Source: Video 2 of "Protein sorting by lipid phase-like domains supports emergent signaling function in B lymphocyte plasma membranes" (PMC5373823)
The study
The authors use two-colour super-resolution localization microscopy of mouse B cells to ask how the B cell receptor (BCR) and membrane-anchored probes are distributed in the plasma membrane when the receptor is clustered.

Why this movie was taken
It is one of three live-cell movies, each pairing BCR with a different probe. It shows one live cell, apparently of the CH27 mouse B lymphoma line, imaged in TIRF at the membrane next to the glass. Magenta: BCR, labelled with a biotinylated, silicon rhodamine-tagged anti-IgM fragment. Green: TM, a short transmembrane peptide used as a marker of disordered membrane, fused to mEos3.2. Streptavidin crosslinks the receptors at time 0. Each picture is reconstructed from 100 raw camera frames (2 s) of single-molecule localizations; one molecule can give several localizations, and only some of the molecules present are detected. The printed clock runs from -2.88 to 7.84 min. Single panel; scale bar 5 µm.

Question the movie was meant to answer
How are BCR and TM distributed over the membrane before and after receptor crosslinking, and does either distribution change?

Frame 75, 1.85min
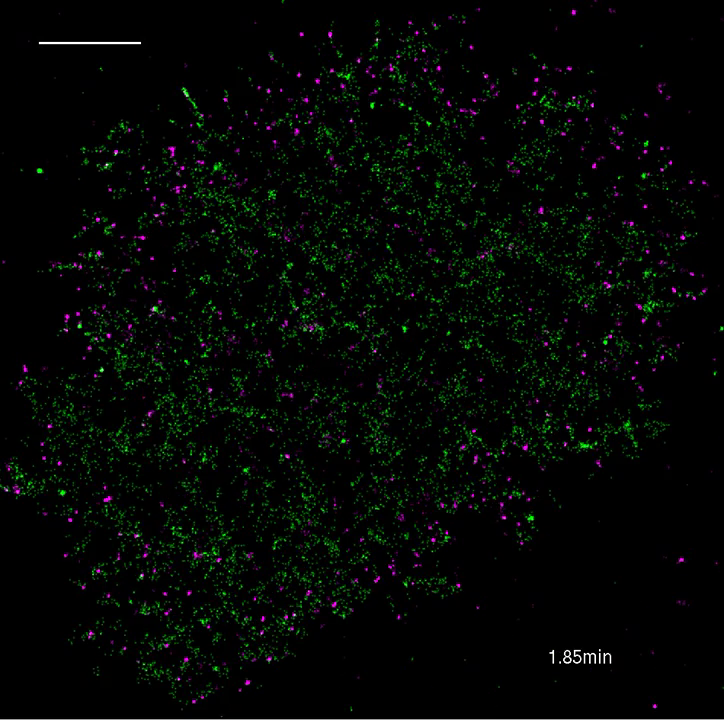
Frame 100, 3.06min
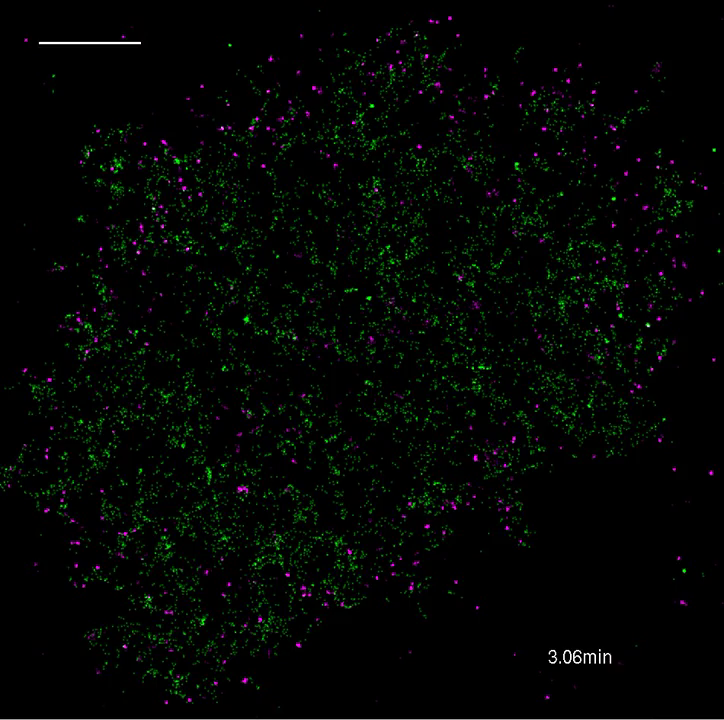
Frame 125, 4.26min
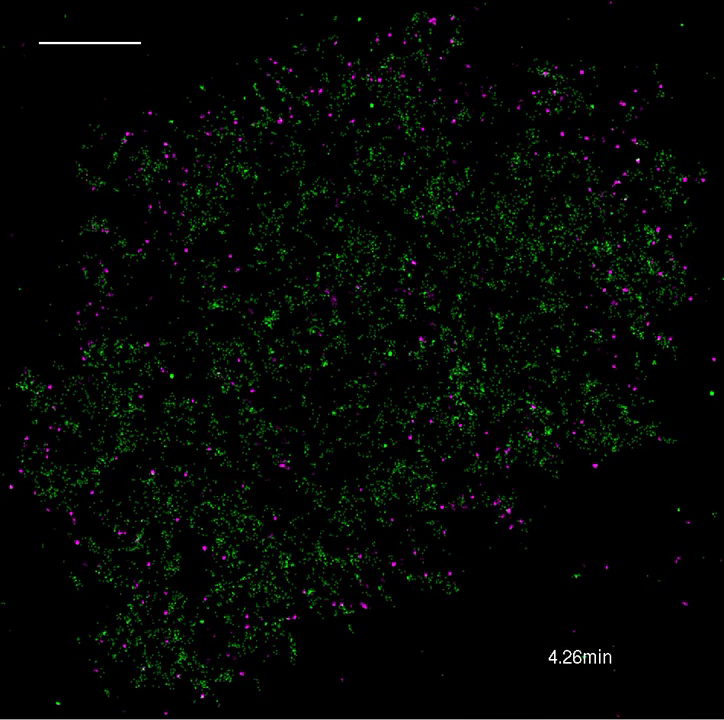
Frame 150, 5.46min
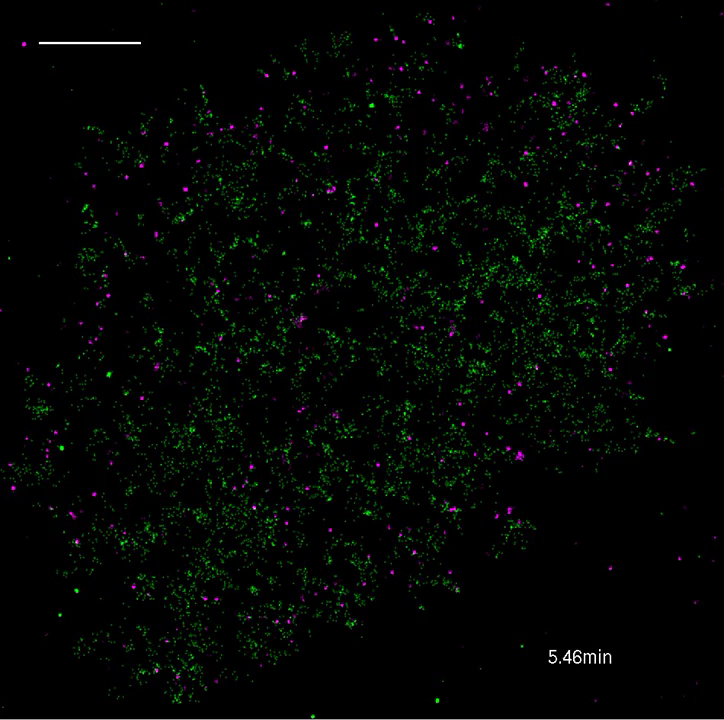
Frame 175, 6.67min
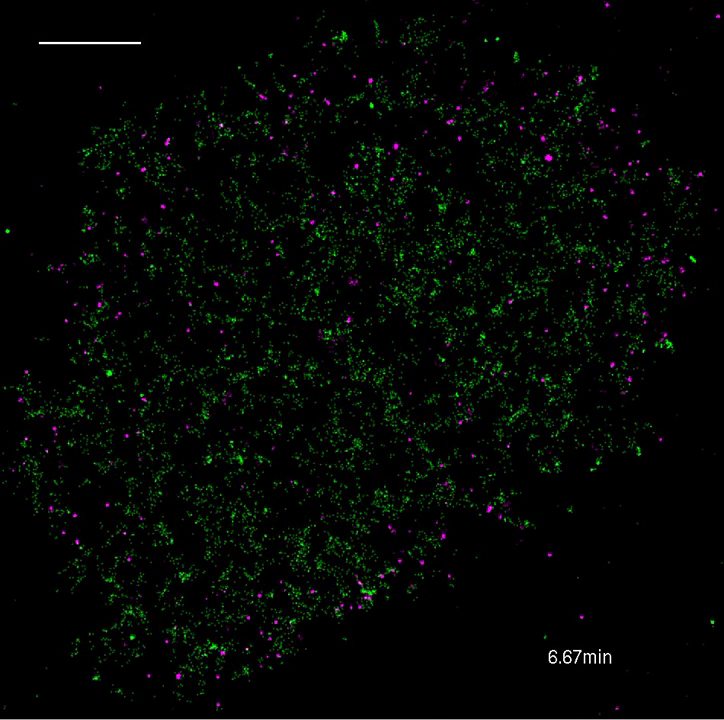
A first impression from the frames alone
BCR arrest spreads unevenly: the margin arrests within about half a minute, the centre only after several minutes. Seen: by frame 51 the marginal BCR haze is replaced by small round puncta that reappear in place (about 60% per reconstruction in my notes, about 20% at rest). At the centre the recurrence stays near 20% until about 4 min, with few sharp puncta and faint smears. It approaches half after 5.5 min, and the last close-ups show more sharp interior puncta. Known: streptavidin bridging slows BCR. Inference: streptavidin may be delayed in the tight cell-glass gap, or marginal receptors may be held more readily by cortical actin, or crosslinked groups may slowly move inward. If access is the cause, time 0 differs from place to place, and averaging the whole contact mixes bridged with unbridged receptors.

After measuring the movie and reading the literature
Receptors freeze from cell edge toward the centre
In three of three filmed B cells sitting on glass, adding a crosslinker stopped the antigen receptors on the underside first near the cell's rim and only later, by up to several minutes, deep under the middle; why this happens was not tested.

When streptavidin bridges biotin-labelled B cell receptors, they stop diffusing. In these pictures a moving receptor leaves a diffuse cloud that is gone two seconds later; a stopped one leaves a round dot that reappears in place. The first reader saw the rim stop first and the centre minutes later. That is there, in 3 of 3 cells filmed.

In the main movie, reappearance above chance at the rim climbs from 0.22 to 0.67 by about a minute. More than 5.9 um from the edge it is 0.12 at 2-3 min, 0.30 at 4-5.5 min and 0.50 afterwards. Half-times rise with depth in all three cells (rank correlation 0.98, 0.98, 1.0), although the deepest bins are poorly constrained and not always last. A spot-free correlation measure agrees in the main.

It is unlikely to be an imaging fault. The membrane probe shows no such change, and matching spot brightness keeps the delay in all three cells. In the main movie both channels dip in the first 12 s after addition, so that interval should be ignored.

The cause is untested: streptavidin was not imaged, and dose, glass-bound crosslinker and actin were not varied. The simplest account is access, with streptavidin entering the gap under the cell from the side and being captured on the way. Distance to the nearest edge predicts early arrest better than nearness to the cell's middle in 3 of 3 cells, and depth remains after removing receptor density (-0.77, -0.54, -0.30). Frozen receptors in two cells barely move inward. Depth squared rises at 0.23-0.35 um2/s, which a rough capture estimate can reproduce with the stated 1 ug/ml and assumed gap and receptor density.

Several measurements pull the other way. The front's exponent is 1.9, 3.9 and 2.5. Arrest is uneven around the rim, and a few central spots freeze early. The main cell's deep centre stays below its rim to the end (0.30 v 0.59), which a lasting cortical difference would also give. In Video 3 density explains nearly as much as depth. I put access at about 60%.

The paper does not report this: it pools live data over 0-6 min and describes only a labelling-density gradient, and its live-cell figures pool positions. The group's 2015 paper shows receptor slowing in time; the passages read do not map it in space. What is new is the dependence on depth, within three cells of one line. Labelled streptavidin, or a higher dose that should speed the front, would decide the cause.

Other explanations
1. Crosslinker carried inward on mobile, half-occupied receptor-streptavidin complexes (about 18%): also gives a front of this size; not separable here.
2. Regional cortex, or a signal-driven cytoskeletal change starting at the edge (about 12%). For: rim recurs more at rest (0.22 v 0.09); main's deep centre stays below the rim at the end. Against: late depth dependence is gone in 2 of 3 cells. Untested.
3. Lower receptor density slows pairing (about 6%). For: raw correlation of early arrest with resting BCR is 0.53, 0.42, 0.52; its partial given depth is 0.17, 0.29, 0.24, nearly equal to depth's -0.30 in Video 3. Against: depth is the larger partial in 3 of 3, and density-matched tiles still fall with depth, though in Videos 1 and 3 only beyond 4.5 um.
4. Artefact of brightness, crowding, bleaching or focus (about 4%). For: spot brightness and neighbour density have larger coefficients than depth (0.62 and 0.58-0.82 v 0.37-0.62 in size), although arrest itself raises both; imaging was briefly disturbed at addition in main. Against: matched comparisons keep the delay in 3 of 3 (Video 3's crowded bins are too small, 3-16 spots), and probe channels do not show it.
5. Frozen groups moving inward: not supported. Tracks of >=8 detections drift inward 0.014-0.035 um/min in main and ~0 in Video 1 against ~1 um/min needed. Central tracks are few (44, 33, 9) and Video 3 is too sparse and scattered (one zone -0.12+-0.06, outward) to add much.

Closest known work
Nearest opened: PMC4467025 (Stone and Veatch 2015, keyword passages). Same line, biotin-Fab BCR and soluble streptavidin (5 ug/ml), 20-s time bins, marked drop in BCR diffusion soon after addition. What is left as new: the drop depends on distance from the cell edge, with minutes of delay under the centre.
PMC5373823 (source, opened): pooled in space, as above.
Not opened, search openings only: PMC7504294 (reaction-diffusion of antibody binding to CD4 on T cells, no gap beneath a cell) and PMC8895951 (binding-site barrier for antibody in tumours; similar in kind if access is the cause).
No direct match in searches 20, 21, 27, 32, 33; two last searches were refused for quota (37, 38), so RBL/IgE and later work by this group were not covered.

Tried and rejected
Inward transport of frozen puncta (few central tracks). Receptor density as main cause (weakest exclusion in Video 3). Focus, drift or splice artefact (probe channels and clock gaps; a brief disturbance at 0-0.2 min in main remains). Brightness and crowding bias. Drain of central BCR into a rim sink: rim-to-centre intensity ratio falls from 1.44 to about 1.1-1.2 after crosslinking. Square-root law: better than linear but not proven. First mask caught scale bar and borders, replaced; one run gave no output, redone as a check.

